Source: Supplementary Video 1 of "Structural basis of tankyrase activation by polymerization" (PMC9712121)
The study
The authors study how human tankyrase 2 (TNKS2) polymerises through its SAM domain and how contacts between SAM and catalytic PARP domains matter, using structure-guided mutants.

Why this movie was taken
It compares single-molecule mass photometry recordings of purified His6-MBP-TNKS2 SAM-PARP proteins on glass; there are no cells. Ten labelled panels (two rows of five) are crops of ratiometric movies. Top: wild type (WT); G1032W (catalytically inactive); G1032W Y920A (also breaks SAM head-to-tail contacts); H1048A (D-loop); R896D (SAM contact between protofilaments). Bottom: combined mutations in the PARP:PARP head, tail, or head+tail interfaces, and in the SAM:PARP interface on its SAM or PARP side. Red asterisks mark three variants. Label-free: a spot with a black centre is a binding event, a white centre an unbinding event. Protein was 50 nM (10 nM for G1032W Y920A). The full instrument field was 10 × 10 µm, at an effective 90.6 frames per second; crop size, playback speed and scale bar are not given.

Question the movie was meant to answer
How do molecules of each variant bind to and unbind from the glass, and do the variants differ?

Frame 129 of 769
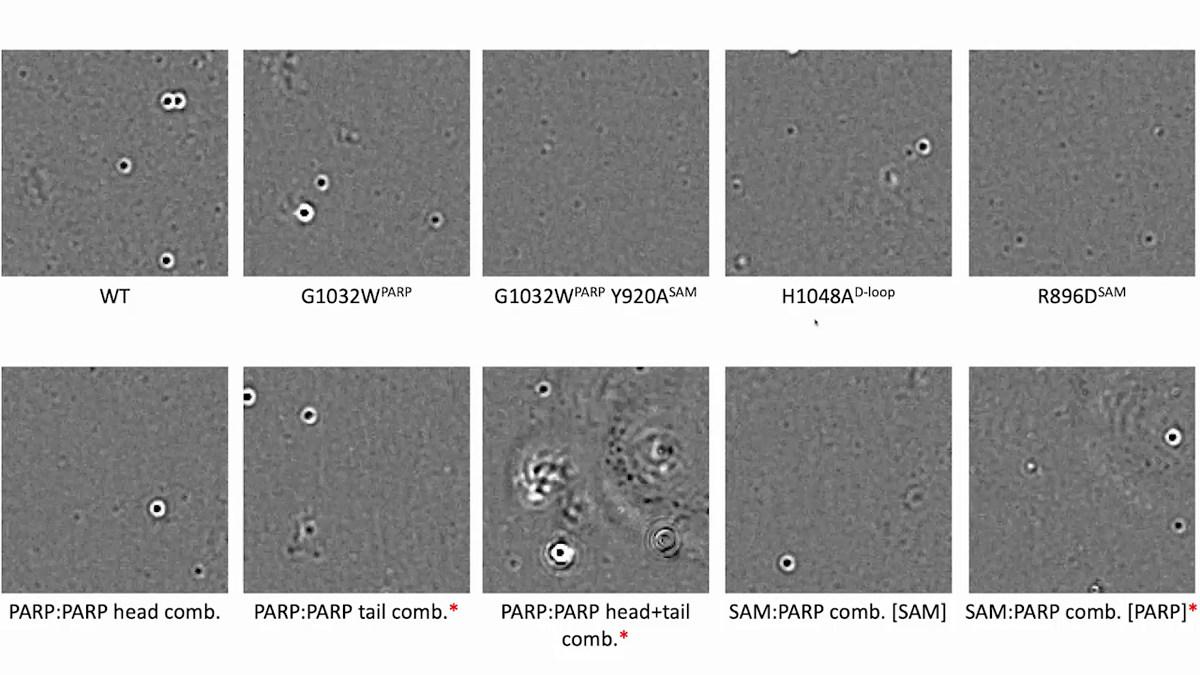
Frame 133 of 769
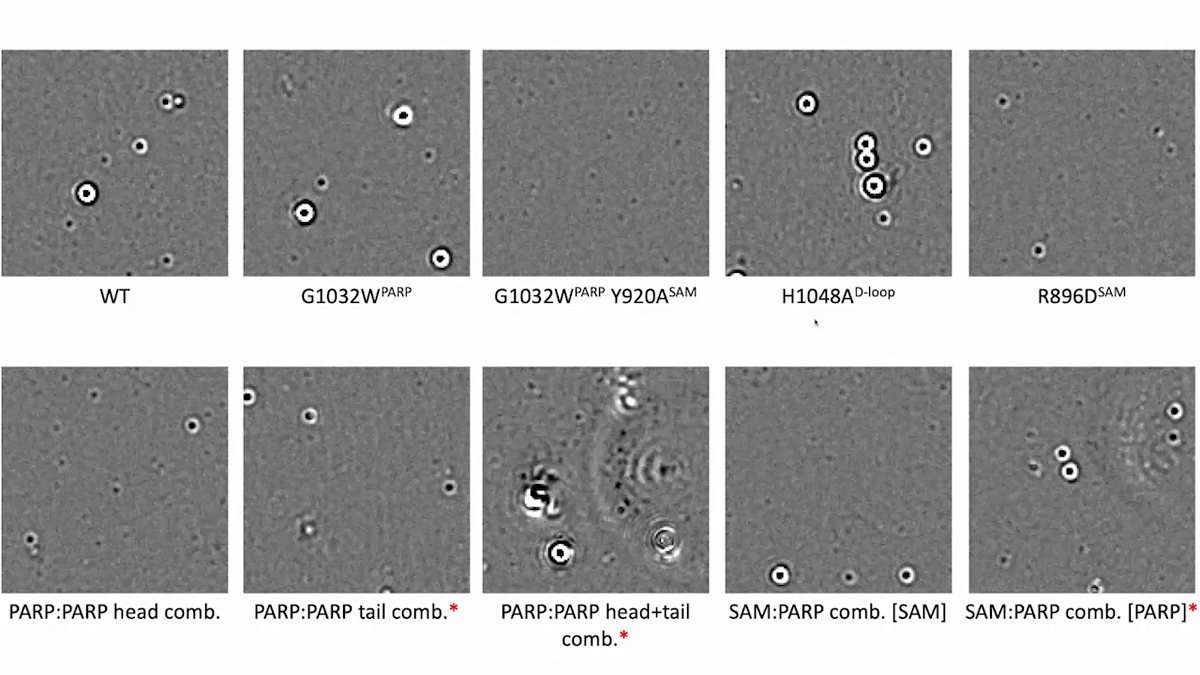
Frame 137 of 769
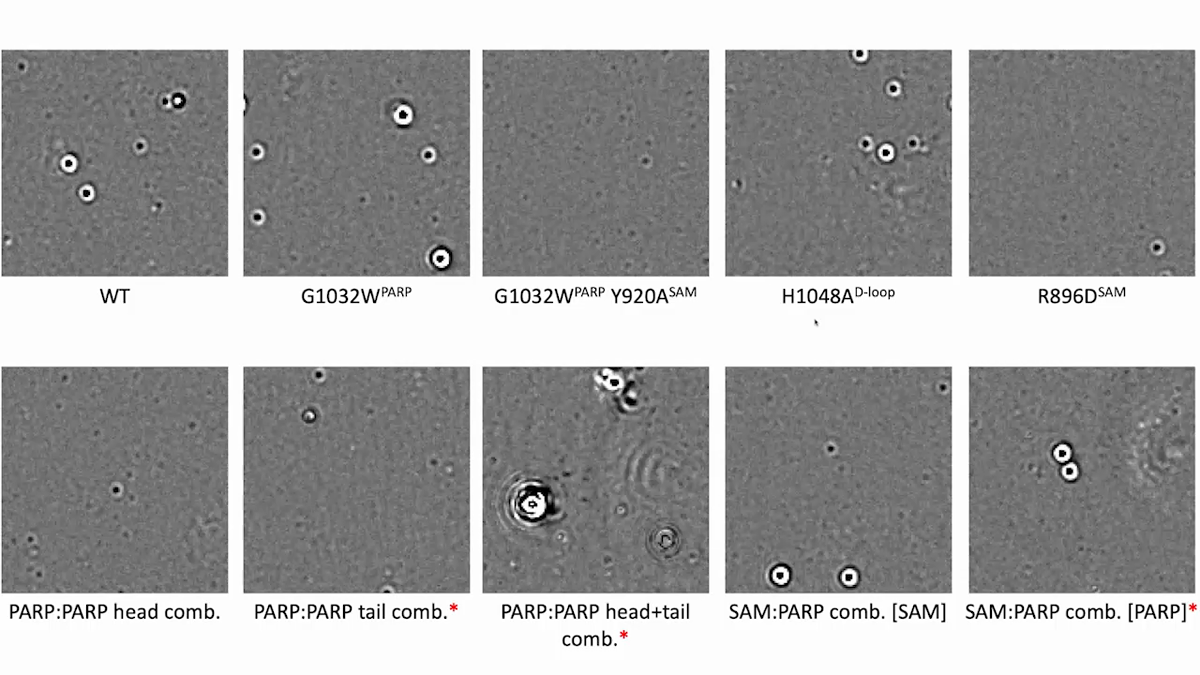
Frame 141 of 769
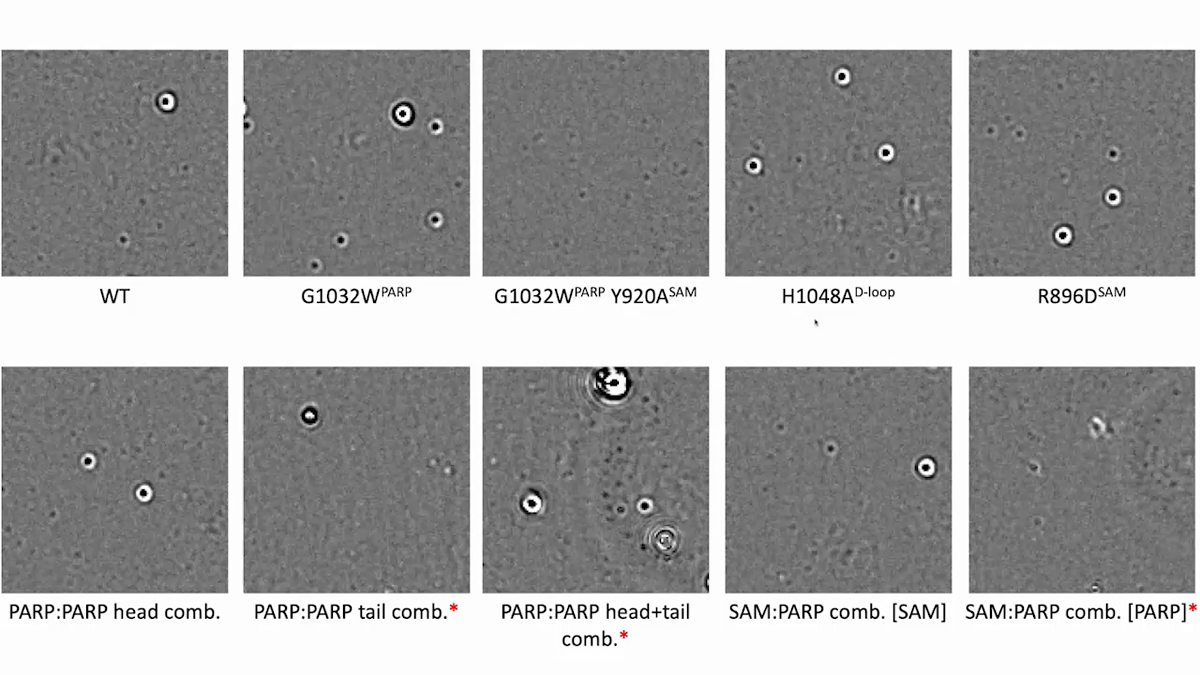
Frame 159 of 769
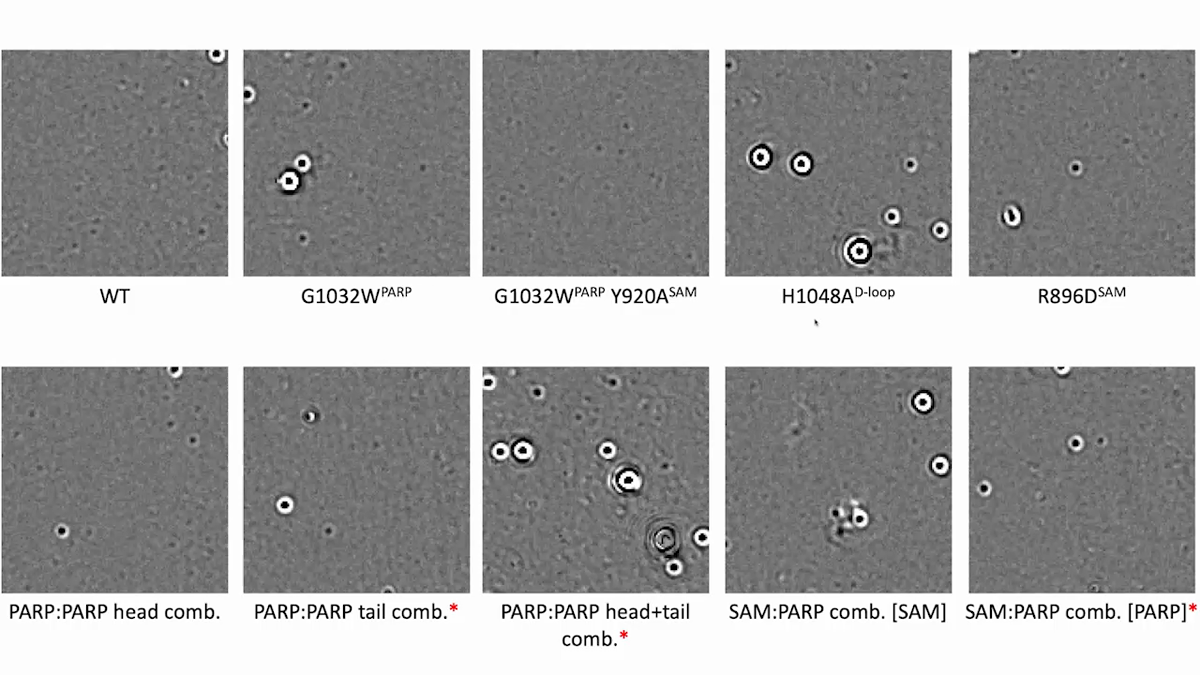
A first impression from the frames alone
A flickering site appears where a large aggregate touched down. Frames: mottled material (129-132) becomes a large multi-ringed object (137), then a compact strong spot (141). In the sampled frames a small ringed spot then recurs at the same position, within contact-sheet precision (for example 176, 220, 242, 253, 330, 335, 395, 439, 593, 615, 637, 651, 681). I saw no such spot there before 129. Established: ratiometric imaging cancels anything motionless, so a recurring signal means continuing change. Inference: the aggregate left a loosely held residue that keeps moving, or a sticky patch that keeps capturing and releasing molecules. The earlier notes treated the touchdown and the flickering sites separately. This case links them and suggests that some white-centred 'unbinding' spots come from residue of large particles rather than from release of single molecules.

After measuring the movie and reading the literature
Some landed clumps leave spots that keep flickering
Where one large protein clump landed on quiet glass, a small spot flickered dark and bright for the rest of the recording, but most large landings (60 of 64 counted) left no such lasting flicker, and the four that did were all in variants the authors had already flagged as sticky.

The decisive test, native contrast at the site before and after landing, cannot be run on this clipped ratiometric movie, and replicate recordings are not available. Most large touchdowns do not do what this one does: 60 of 64 counted left no persistent flicker.

In mass photometry a motionless particle vanishes from the ratiometric image, so a returning spot marks continuing change. For the nominated site in the head+tail mutant the observation is solid. The glass was silent for 120 frames (local rms about 5.5). Mottled material drifted in, became a multi-ringed object at frames 137-139 and a compact spot at 141. From 147 to the end the site flickered in 98% of sampled frames, without decay. Dark and bright flickers share one centre, within about 2 px of the touchdown.

Of size-matched large touchdowns, 4 of 19 in the three asterisked panels left a lasting site, against 0 of 45 in the other seven. One of the four is weak. Two more births lie at panel edges and are not counted. This is a property of these recordings; with one recording per variant it cannot be assigned to the mutations. Weaker, shorter flicker also followed some landings in the head, G1032W and WT panels, so the difference may be one of degree. Other hot sites in the head+tail panel were active from the start, and their origin is unseen.

What flickers is inference. The signal is reversible: dark and bright balance, and its autocorrelation suits a bounded fluctuation, not accumulation. It does not follow the ringed object (correlation 0.16), although halves of that object track each other at 0.71-0.88. Spot fits at the site (R2 0.34-0.58) resemble simulated movement (0.57-0.60) more than simulated single binding (0.88-0.97) or typical patch binding (0.79-0.89). But real landings fit at only 0.59-0.70, patch binding overlaps, and the main mode is a centred spot, so exchange of molecules on a sticky residue remains possible. Net retained mass is suggested but not secure.

Some white-centred spots therefore do recur at an aggregate's landing place; that they are not molecular release is untested. The authors flagged these same three variants as repeatedly binding and unbinding and suggested aggregation; Fig. 5e and Extended Data Fig. 9 add no site-level data. PMC12875028 already describes wobbling and unbinding artefacts. What is left as new is the timed link at a few sites: a modest technical observation.

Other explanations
1. Sticky patch capturing and releasing molecules: about 35% as main contributor. For: balanced black and white, centred-spot mode, authors' wording. Against: poorer single-spot fits than simulated patch binding at the median, one-peaked continuous amplitudes without obvious steps. Not excluded.
2. Instrument jitter making a static bright particle flicker: about 7%. Against: mode correlation with the permanent ringed object 0.16, below the null 95% of 0.19, while two halves of that object correlate at 0.71 and 0.88, so the method can detect shared motion; rms at five other hot sites and that object does not covary (|rho| up to 0.08). Both halves also share the object's own motion, so this is not a clean test of field-wide jitter.
3. Pre-existing hot spot crossed by chance: under 3%. Against: 120 silent frames.
4. Duplicate, splice or display artefact: under 3%.
5. Variant-independent effect of size or looseness: open. Against variant specificity: one recording per variant, and weaker, shorter flicker after touchdowns in the head panel (577, 681), G1032W (565) and after a strong WT landing (385), with rms 9-14 and 30-64% active. The large WT touchdown at 325-361 left none.

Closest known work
PMC9712121 (source; passages and both mass-photometry figures opened): same flicker tendency, same three variants, aggregation suggested. Not there: a timed birth of a flickering site at an aggregate landing.
PMC12875028 (opened), nearest mechanism: 'wobblers' and 'unbinders' distort spots and create false low- and negative-mass events in mass photometry. Differs: short events of 30-800 kDa particles, not lasting sites left by large aggregates.
PMC9650645 (opened): reversible and irreversible protein adsorption on glass by iSCAT; no aggregate-born sites in the passages read.
PMC11342371, PMC13736520: search hits only, not opened.
Left as new: only the timed link between a large touchdown and a lasting flicker site.

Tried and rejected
First touchdown census was too permissive. A second counted all clipped landings on quiet sites: 4 distinct of 189 in asterisked panels, 0 of 560 elsewhere, p=0.004; my first draft miscounted this as 3 of 190. It was not size-matched, so it is replaced by the size-matched count 4 of 19 against 0 of 45. Events within a recording are not independent and there is one recording per variant, so these p values are descriptive.
Real-data template test gave no clean separation: isolated unbindings fitted at R2 0.27-0.45 and landings in this panel at 0.32-0.50; one edge site was unusable because of the border. Simulated controls were then added.
Cannot be run here: native contrast before and after landing, mass in kDa, real time, replicate recordings.

